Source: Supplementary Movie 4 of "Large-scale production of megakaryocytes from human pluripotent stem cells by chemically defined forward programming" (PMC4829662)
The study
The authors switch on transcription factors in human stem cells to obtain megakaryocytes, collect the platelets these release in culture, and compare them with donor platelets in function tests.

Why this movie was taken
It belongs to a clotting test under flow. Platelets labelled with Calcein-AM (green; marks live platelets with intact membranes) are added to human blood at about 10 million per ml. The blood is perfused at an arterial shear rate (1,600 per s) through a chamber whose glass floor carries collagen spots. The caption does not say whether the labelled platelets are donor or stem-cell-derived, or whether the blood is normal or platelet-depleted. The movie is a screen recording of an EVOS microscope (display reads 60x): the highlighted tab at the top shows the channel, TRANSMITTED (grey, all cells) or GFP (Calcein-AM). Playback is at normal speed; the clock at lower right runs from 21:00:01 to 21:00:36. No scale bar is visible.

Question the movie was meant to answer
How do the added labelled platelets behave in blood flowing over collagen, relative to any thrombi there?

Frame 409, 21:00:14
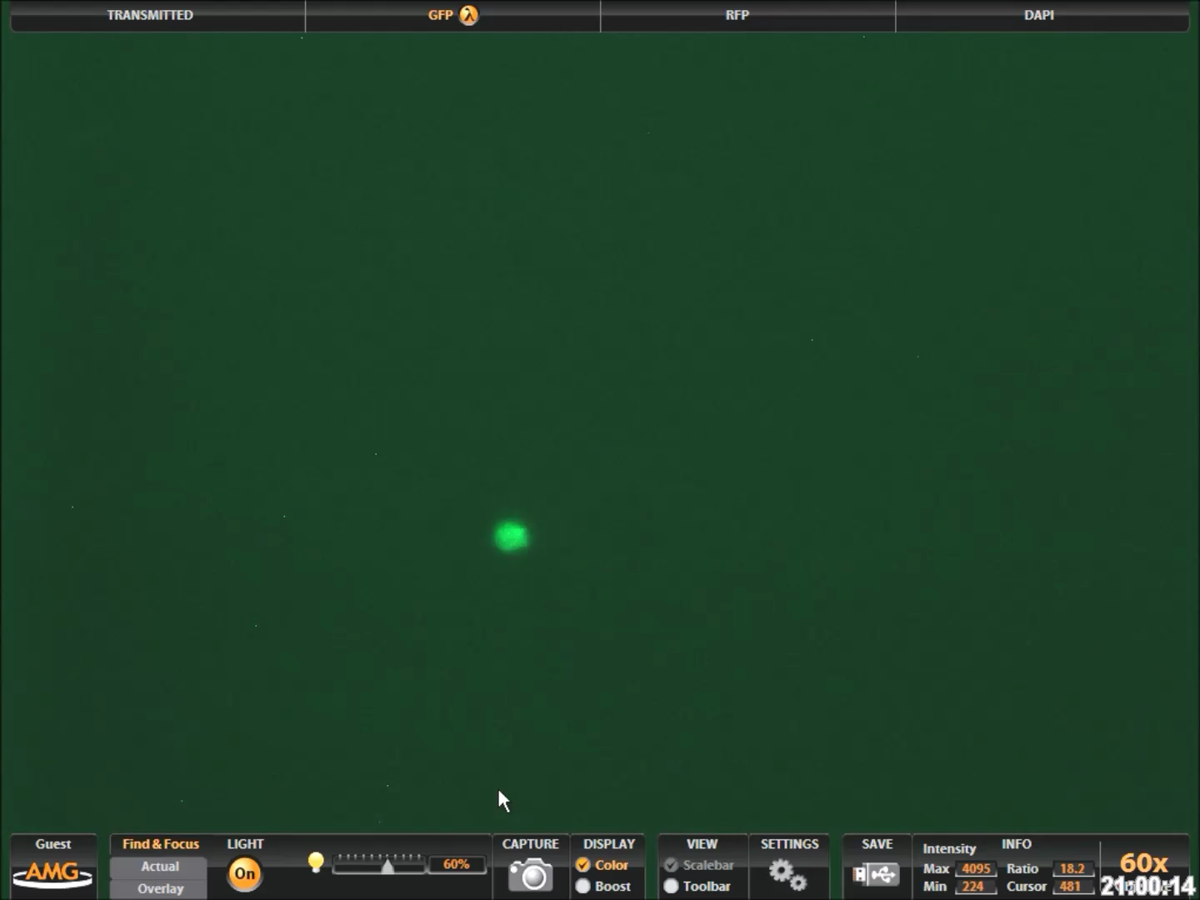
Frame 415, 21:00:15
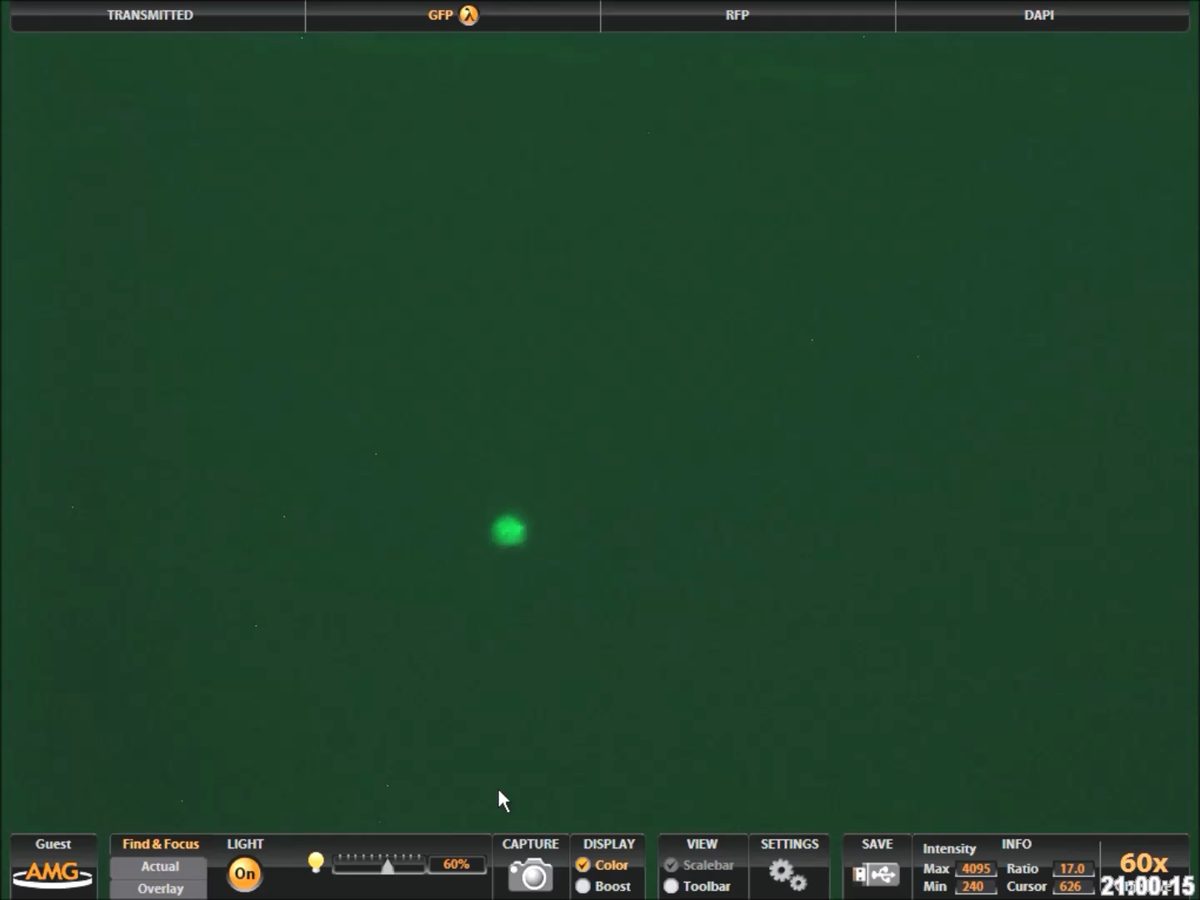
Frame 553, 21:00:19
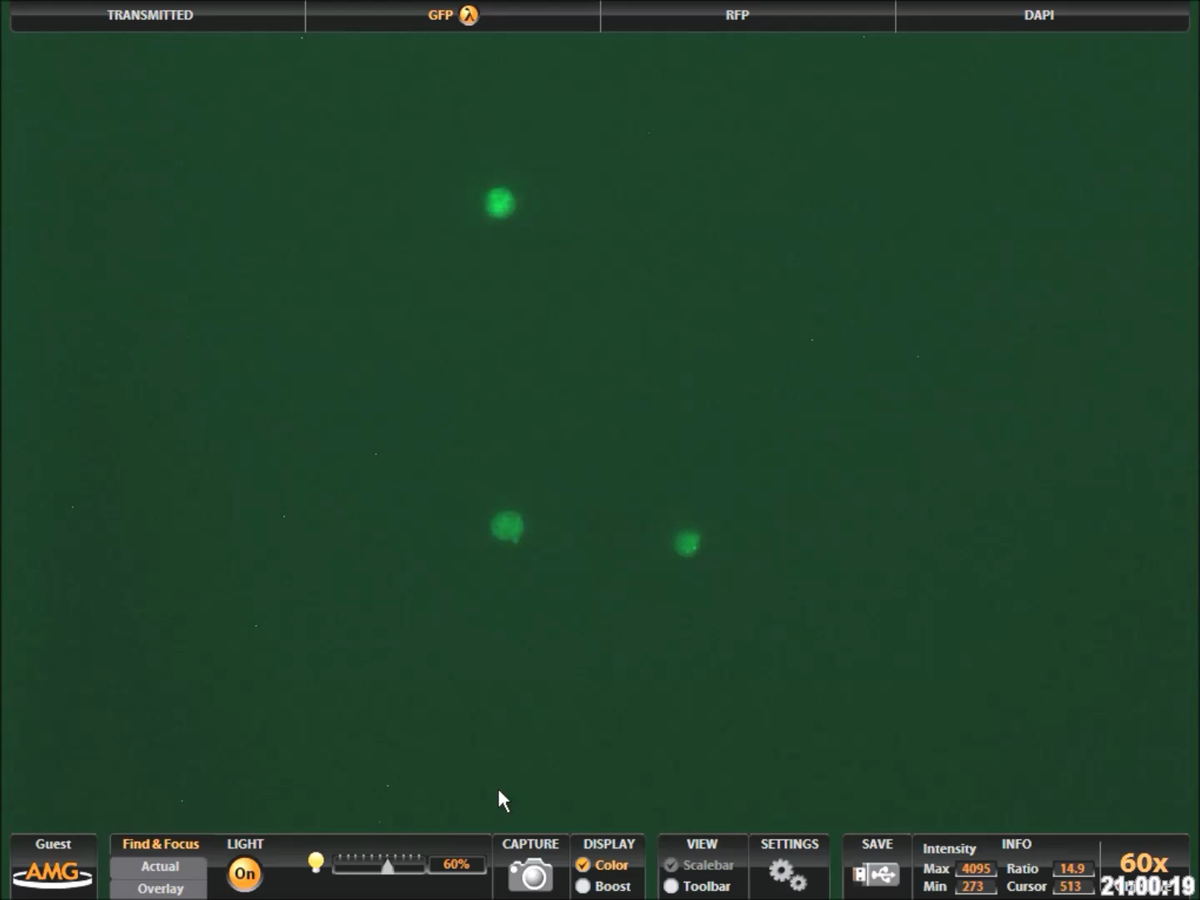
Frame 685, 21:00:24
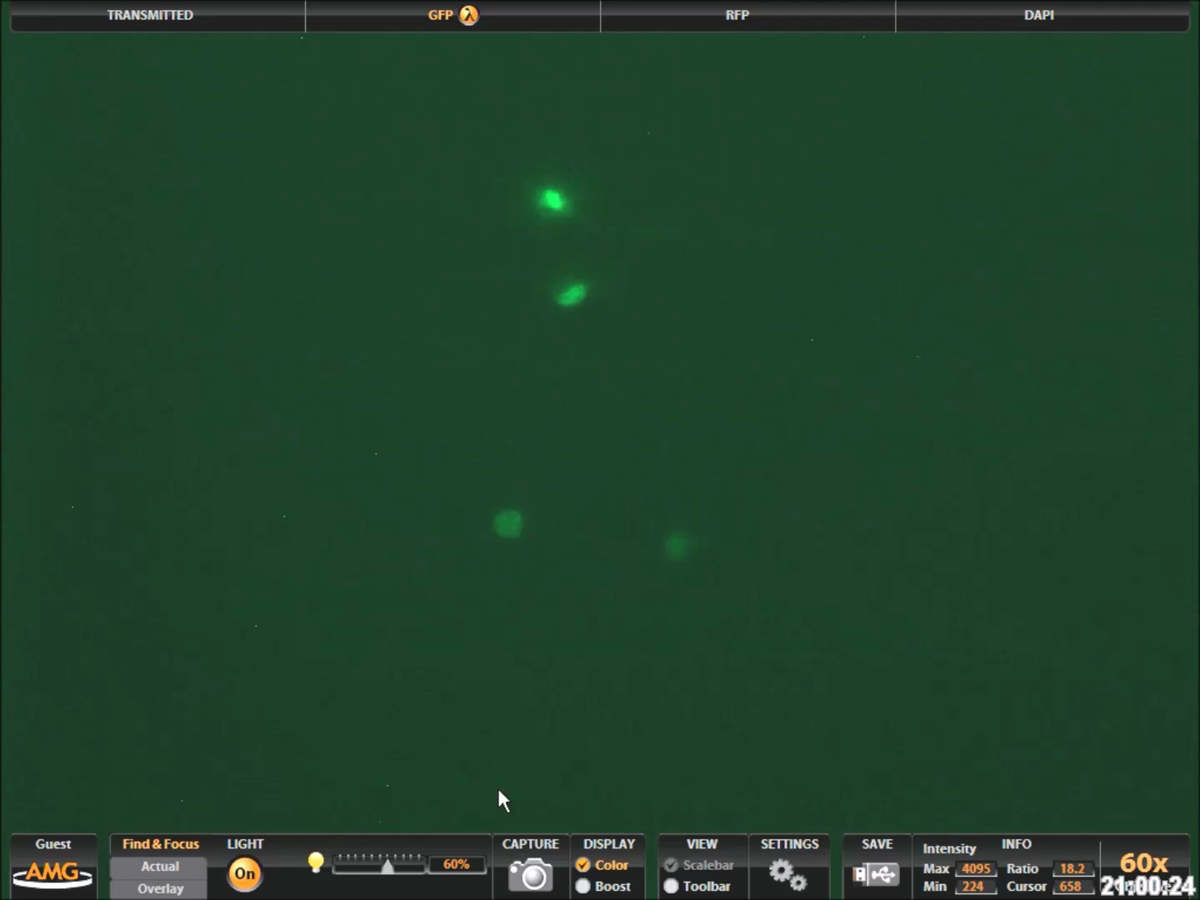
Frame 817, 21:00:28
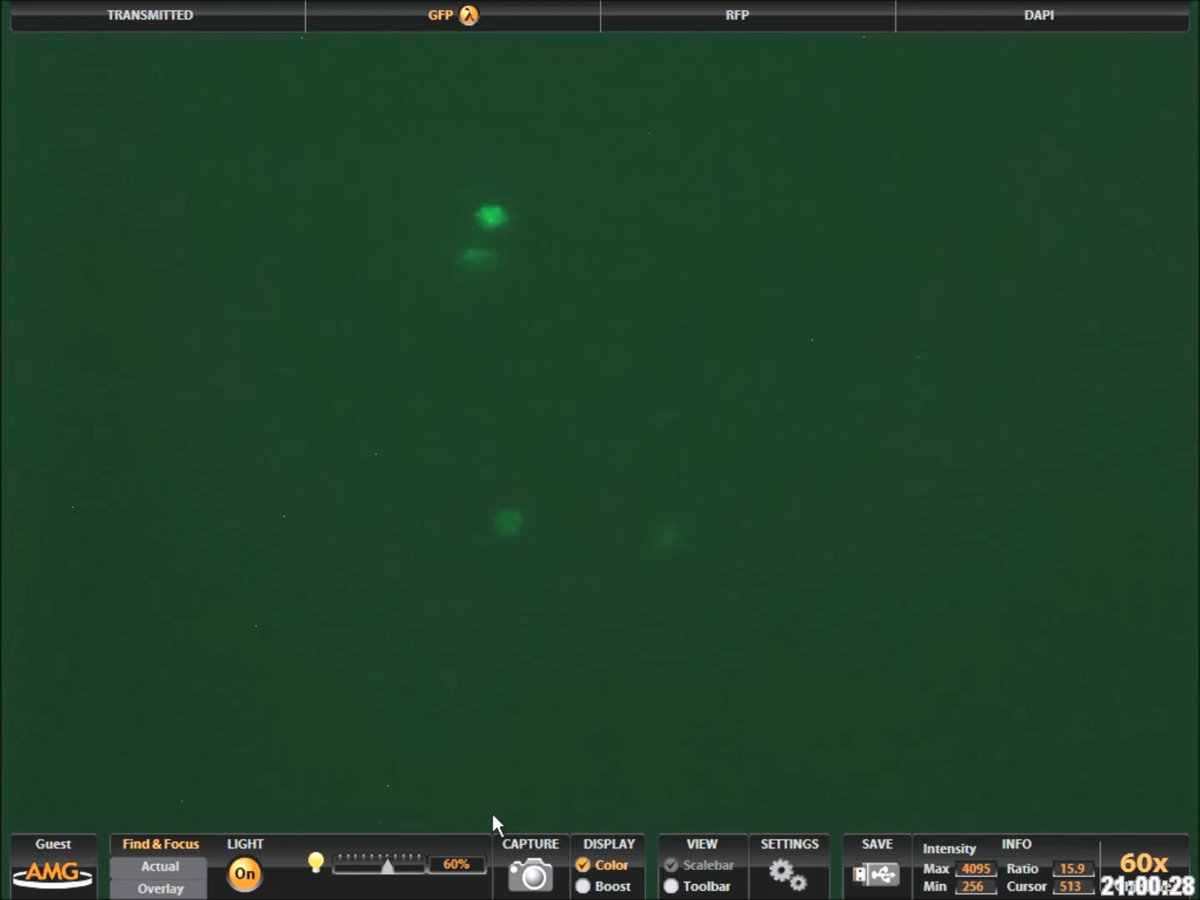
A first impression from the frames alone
Two platelets, about six seconds apart, use nearly the same pair of stopping points. Seen in frames: the far-side platelet of about 21:00:18 pauses, slips roughly one to one and a half body widths downstream and rounds up, then later leaves. A second platelet arrives at about 21:00:24, first stops within about half a body width of the same place, and slips to a second stop only about half a body width from the first one's second stop. The earlier notes recognised the shared first stop only. Inference: the path may have discrete capture points, such as unlabelled platelets or von Willebrand factor patches on collagen, so the step length would reflect the spacing of fixed ligand as well as random bond lifetimes. Only two platelets show this, so chance remains possible.

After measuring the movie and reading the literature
Two platelets pause near the same clot edges
Two of two labelled platelets on one edge of a small clot, arriving about six and a half seconds apart, paused within a body width of each other at two successive places, but they crept while pausing, slipped different distances, and are too few to tell shared sticky spots from chance.

The test the claim needs most, more platelets on the same path with von Willebrand factor and unlabelled platelets visible, cannot be run here. The claim rests on 2 of 2 labelled platelets on one side of one small clot in one movie.

The first reader proposed that these two used nearly the same pair of stopping points, and that fixed sticky spots might set how far a platelet slips. Tracking every kept frame confirms the outline. The platelets land at frames 485 and 683, 6.6 s apart. Their first stops are 0.47 body width apart and their second stops 0.76. The stage hardly moved: an adherent platelet elsewhere drifts about 3 px.

The details weaken the idea. Each platelet creeps downstream by about 7-13 px during its first stop. The slips differ almost two-fold, about 32 and 60 px. The second platelet slides past the neighbourhood of the first one's second stop and is held further on. The first had become round before it slipped, not after.

Chance cannot be excluded, nor is it comfortable everywhere. Two random stops per visitor match this closely in 43%, 20% or 8% of trials on rims of 70, 100 or 150 px; the longest is nearest the clot's visible span and least favours my reading. Given a shared first stop, random slips bring second stops within 10 px along the flow in 21-45% of trials and within 18 px in 37-78%. Another result favours shared sites: a blurred blob appears for about 0.4 s after the first platelet vanishes, within about 2-7 px of the second platelet's third stop. Its identity is unknown. Near-side platelets give no usable control. Once, two distant platelets slipped together, so flow may time some slips.

Seen: two stop-and-creep paths along one clot rim. Untested: why they stop. I favour known stop-and-go movement through short-lived bonds, constrained by the clot's bumps and wake. PMC6763557 describes this motion; what remains new is only the paired positions. PMC10054393 found no significant effect of synthetic texture on travel distance, which does not help the topography part of my reading.

The source paper counts labelled platelets per thrombus area (Fig. 6f,g; Supplementary Fig. 5d,e) and describes rolling and surface surveying in mice. I found no shared stops there. Movie 3 showed no green channel in the frames viewed. Movie 5 shows stops close together at one wound, and Movie 6 is too crowded.

Verdict: real proximity, partly misdescribed; cause undecided.

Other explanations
1. Discrete fixed capture points (unlabelled platelets or VWF patches) setting step length: about 15%. For: separations of 0.47 and 0.76 body width, little stage shift, possible third coincidence near x=451-461, rim test down to 8%. Against: continuous creep, platelet 2 sliding past platelet 1's second stop, unequal steps (about 32 and 60 px), n=2.
2. Flow or pump disturbance timing the slips: about 8%; can coexist with either. For: at frames 523-535 platelet 1 and a separate lower platelet, (749,552)->(689,541), slipped together. Against: one clear coincidence only; explains timing, not place.
3. Stage shift, splice or display artefact: about 2%. Against: reference drift about 3 px. Irregular refreshes and a blended frame (745) limit timing only; the stops last about 0.8 s or more.

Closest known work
Nearest opened: PMC6763557 (passages). Same: transient GPIb-VWF adhesion with 'classical stop and go motion', tethers, and movement to lower-shear zones downstream. Left as new: only that two successive platelets paused near the same two places on one aggregate, n=2 and unexplained.
PMC4284388 (passages): translocation on VWF with shear-specific rounding; no shared stops in the passages.
PMC5527092 (passages): tracked stop/start translocation on purified VWF under arterial shear; population statistics, no site reuse in the passages.
PMC10054393 (passages): platelets tracked on altered nanotopography; travel distance and speed did not differ significantly. Nearest test of surface texture, but synthetic, and it does not support topography setting travel distance.
PMC12335590 (passages): rolling velocities on VWF at 1,500 per s; no stop map in the passages.
PMC12960359 (passages): heterogeneous adhesion over collagen and VWF; no single-site reuse in the passages.
PMC7005007 (opened): no relevant passage returned.
Dopheide 2002, Savage 1996 and Maxwell 2006 were seen only as references, not opened.

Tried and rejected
Tests the claim needs that could not be run: more visitors (only 2), simultaneous VWF and all-platelet labels, a like-for-like second movie, exact GFP-to-transmitted registration (no shared landmark; the aggregate image shifts with focus), and a controlled change of flow.
Run: stage shift, rejected (about 3 px, using one adherent platelet that may itself creep). Equal step lengths, rejected (about 32 versus 60 px). Rounding after the slip, rejected. Random-stop test, inconclusive: 8-43%; it depends on rim length, treats 2-D separations as distances along the rim, and was not calibrated on a positive case.
Near-side control, withdrawn as evidence: the earlier near-side visitor at (545,289) is seen only at frames 535-537 in the tracks, so it may not be a stop; a faint streak-like object at (553,276) at frames 389-391 is likewise no test. The third platelet passing (538,290) therefore counts neither way.

